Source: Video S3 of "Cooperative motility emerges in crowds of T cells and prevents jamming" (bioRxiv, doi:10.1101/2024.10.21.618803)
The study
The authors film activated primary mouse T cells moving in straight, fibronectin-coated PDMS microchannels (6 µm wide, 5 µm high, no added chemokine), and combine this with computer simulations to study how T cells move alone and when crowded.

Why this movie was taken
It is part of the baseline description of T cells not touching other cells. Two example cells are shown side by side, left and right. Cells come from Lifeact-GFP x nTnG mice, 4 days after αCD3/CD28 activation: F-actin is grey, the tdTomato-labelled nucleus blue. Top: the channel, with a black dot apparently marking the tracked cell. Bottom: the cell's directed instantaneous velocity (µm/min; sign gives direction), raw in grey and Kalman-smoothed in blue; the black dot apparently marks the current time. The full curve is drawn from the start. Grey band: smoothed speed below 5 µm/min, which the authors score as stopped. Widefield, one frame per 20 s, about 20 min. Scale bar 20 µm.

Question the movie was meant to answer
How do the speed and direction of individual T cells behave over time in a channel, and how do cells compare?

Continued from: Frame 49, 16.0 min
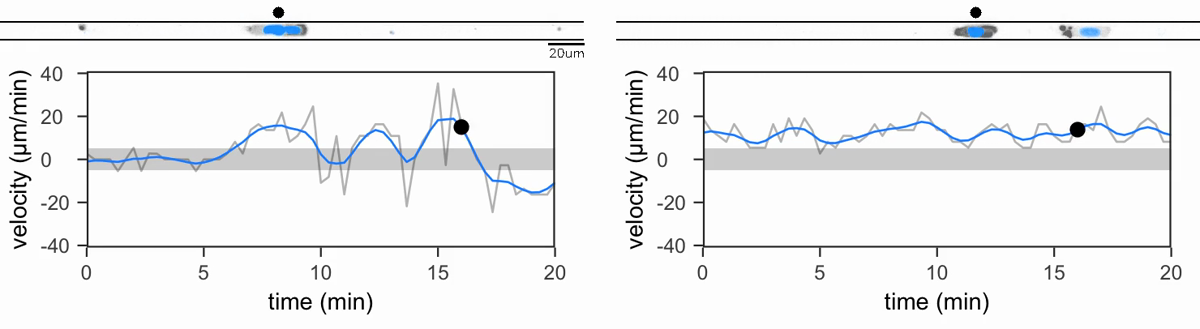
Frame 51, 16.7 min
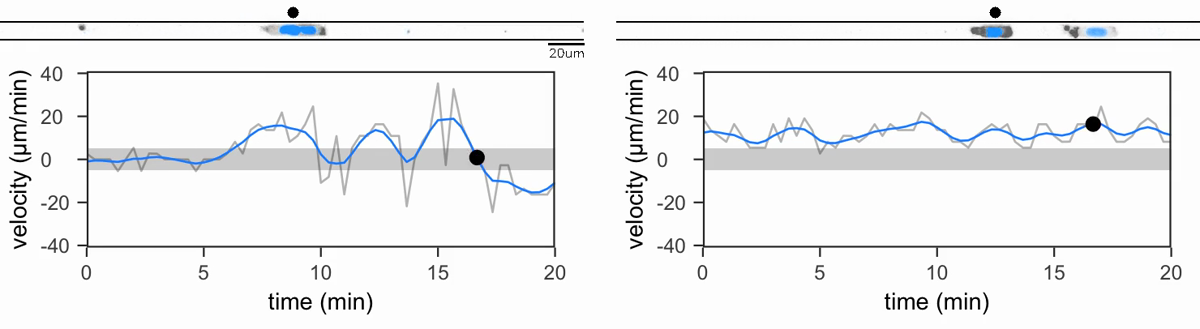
The left cell is still migrating in its old direction, although its smoothed velocity has fallen from about 15 to 1 µm/min, inside the stop band. Front and rear advance about 9–10 µm, and Lifeact still marks the front ahead of the pale rear. As in earlier runs, smoothing anticipates the coming negative steps. The nucleus does slow, from about 14 to 9 µm/min, lagging the front slightly as the cell lengthens from about 32–33 to 34 µm. Pull on the nucleus or rear contraction may be weakening before protrusion does, though this change is near measurement limits. The nearest particle ahead moves about 9 µm with the cell, as piston action or assisting flow would both predict; the trailing one stays lodged against the residue and cannot separate them.

The right cell's acceleration is real: its nucleus advances about 10 µm at 15–16 µm/min and shifts toward the front. The rear gains slightly, shortening the cell to about 22–23 µm, so rear catch-up is not confined to slowdowns. The distant cell creeps ahead, about 28 µm away, still without contact.

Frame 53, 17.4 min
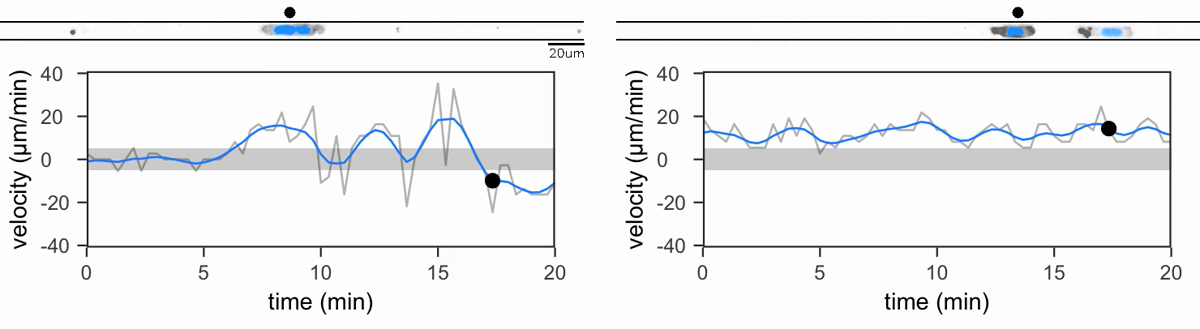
The left cell's third run ends: it stalls for about 20 s, then slips back. During the stall its ends and nucleus barely move; afterwards the ends shift back about 1–2 µm and the nucleus about 3 µm. The crisp Lifeact edge at the old front becomes diffuse, as before the previous slip, while some signal appears at the tapered rear. Front actin assembly or traction may be weakening, but no clear opposite front has formed. The smoothed −10 µm/min, beyond the stop band, runs ahead of this modest shift. Particles on both sides also move back, about 4–6 µm, so flow against a weakly anchored cell remains possible. Whether this becomes true repolarisation depends on the cell continuing backward.

The right cell keeps its polarity, its nucleus advancing 11–12 µm. Both ends move at about 16–19 µm/min, so the 25 µm/min raw peak probably overstates its speed. Its length rises slightly to about 24 µm. The distant cell speeds up too, still about 24 µm ahead, without contact.

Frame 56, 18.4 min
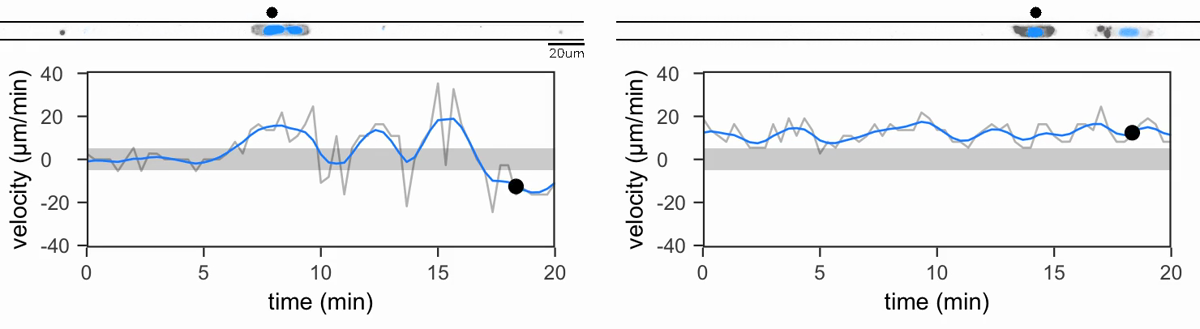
The left cell is now reversing rather than slipping. Unlike the earlier setbacks, this one continues through three successive steps: its nucleus moves back about 5 µm, and its former front withdraws about 8 µm while the opposite end advances about 5 µm. The cell therefore shortens from about 34 to 31–32 µm, and the diffuse Lifeact zone at the old front shrinks against the nucleus. That fits a front being converted into a retracting rear, probably as actin assembly fades there and contraction draws it in, although no sharp Lifeact cap yet marks a new front. Particles on both sides also move back, about 6–10 µm. Flow may assist, but simple carriage would not explain the shortening. The −24 µm/min raw step again mostly reflects the tracked point hopping between nuclear lobes; the body reverses at roughly 5 µm/min, slower than the smoothed −10 to −12.

The right cell keeps its direction, its nuclear speed easing from about 15 to 8 µm/min as its rear slightly catches up. The distant cell stays about 21 µm ahead, without contact.

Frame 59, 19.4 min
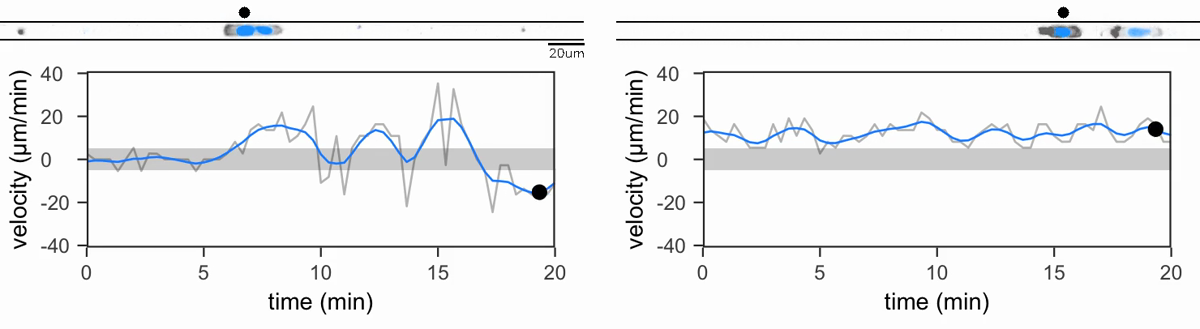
The left cell's reversal has become a sustained run in the opposite direction, so its motile axis has functionally flipped. A dark Lifeact cap appears at the former rear by 18.7 min, just as the cell picks up speed, and it stays there while the old front pales and narrows into a tail. Both ends and both nuclear lobes travel back about 15 µm at a steady length of about 32 µm, first at about 11–13, then at about 17 µm/min. That rivals its earlier forward runs, and the tracked speed now matches the body. The broad nuclear lobe leads. The old front had already withdrawn before this cap formed, so the likely order is loss of the old front, then assembly of a new one as contraction shifts to the opposite end. Particles on both sides also move back, about 13–27 µm; piston action could explain this, but assisting flow is not excluded.

The right cell speeds up again in its original direction, its nucleus covering about 16 µm at a nearly constant 23–24 µm length. At similar running speeds, the cells differ mainly in how stable their motile state and direction are. The distant cell remains about 15 µm ahead, without contact.

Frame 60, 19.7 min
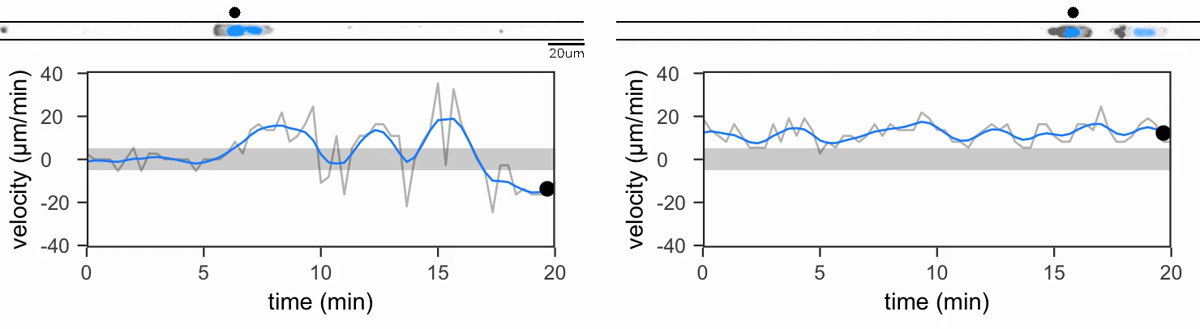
The left cell continues its reversed run, so the flip of its motile axis holds to the end of this interval. Both ends and the nucleus travel back about 5–6 µm in this 20 s step (roughly 16 µm/min) at a nearly constant length of 32–33 µm. Lifeact stays dark at the new leading end and the old front trails as a paler tail, supporting front assembly and rear contraction having swapped ends. The smoothed easing from −15 to −13.5 µm/min looks ahead to a slower final raw step rather than reporting a slowdown now. Particles on both sides also move back, by about 5–13 µm, so assisting flow is still possible.

The right cell keeps its original polarity, its nucleus advancing about 5 µm at roughly 16 µm/min. Its front slightly outpaces its rear. The distant cell moves only about 3 µm, narrowing the gap to about 12 µm, so the run still reflects a cell without contact. Similar running speeds with very different persistence remain the main contrast.

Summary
An activated T cell in a channel moves by keeping an actin-assembling front and a contracting rear coupled to the walls. Its velocity therefore reports both that axis and its traction.

The right cell kept one axis throughout. Its nucleus travelled roughly 240 µm in 20 min, with smoothed speed fluctuating between about 7 and 18 µm/min and never entering the stop band.

The left cell, longer and with a two-lobed nucleus, was paused until about 6.3 min, with changing, Lifeact-rich protrusions at one end. It then built a Lifeact cap at the other end and ran that way, at similar speed to the right cell, until about 10.0 min. It slipped back briefly (10.7), stalled (11.7), ran again (12.4–13.4), slipped (14.4) and ran a third time (15.0–16.7). The front cap faded at 10.4, 13.4 and 17.0 min, before each slip. Twice it re-formed at the same end; the third time the old front withdrew and a cap appeared at the former rear at 18.7. By 19.4 min the cell was running the other way at up to about 17 µm/min. Rear contraction probably swapped ends too, though myosin was not labelled.

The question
Partly answered. The movie clearly shows that T cells touching no neighbour can differ in persistence while sharing a similar running speed. The right cell fluctuates without stopping or reversing (0.0–19.7 min). The left pauses (0.0–6.0), restarts (7.0), stalls (11.7) and reverses (18.4–19.7). At 9.0 min both advance about 14 µm in one minute. The distant cell also ran backward for about two minutes and turned again (2.7–3.7).

Two chosen cells over 20 min cannot show how common each behaviour is, or whether these are stable cell types or passing states. The traces also need care: nuclear-lobe hopping inflates the left cell's raw steps, and smoothing places it in the stop band at 10.0 and 16.7 min while its body still moves.

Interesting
1. In the left cell, front actin faded before each loss of ground, and a cap at the same end returned shortly before it moved on (11.7, 14.4 min). Whether the cell resumed or reversed may depend on which end rebuilds its cap first. Moderate confidence in the pattern (three setbacks, one cell), low in the mechanism. Test: image actin and myosin IIA reporters together at faster rates, vary fibronectin or block β1 integrins, and measure stall and reversal rates.

2. The right cell tended to lengthen during its faster steps and shorten during slower ones (rank correlation about 0.4 over 59 steps), as if the front surges and the rear then catches up. Its Lifeact was most front-weighted about a minute after its slowest steps (rank correlation about −0.6), not at top speed. Low to moderate confidence: changes are 1–3 µm, there are exceptions (16.0, 16.7 min), and it is one cell. Test: cross-correlate both edges in many cells, with and without partial myosin inhibition.

3. Particles ahead of the left cell drifted little while it was paused, then moved with it in both directions with no detectable lag, typically about 1.4 times as far. Piston action would explain most of this; other cell types in tight channels must also push the water column ahead [PMC11495937]. Flow acting on a weakly anchored cell is not excluded, especially at 14.4 min. The halts of the trailing particle were snags on residue and do not count against flow. Low confidence. Test: add tracer beads, record cell-free channels and impose small pressure differences.

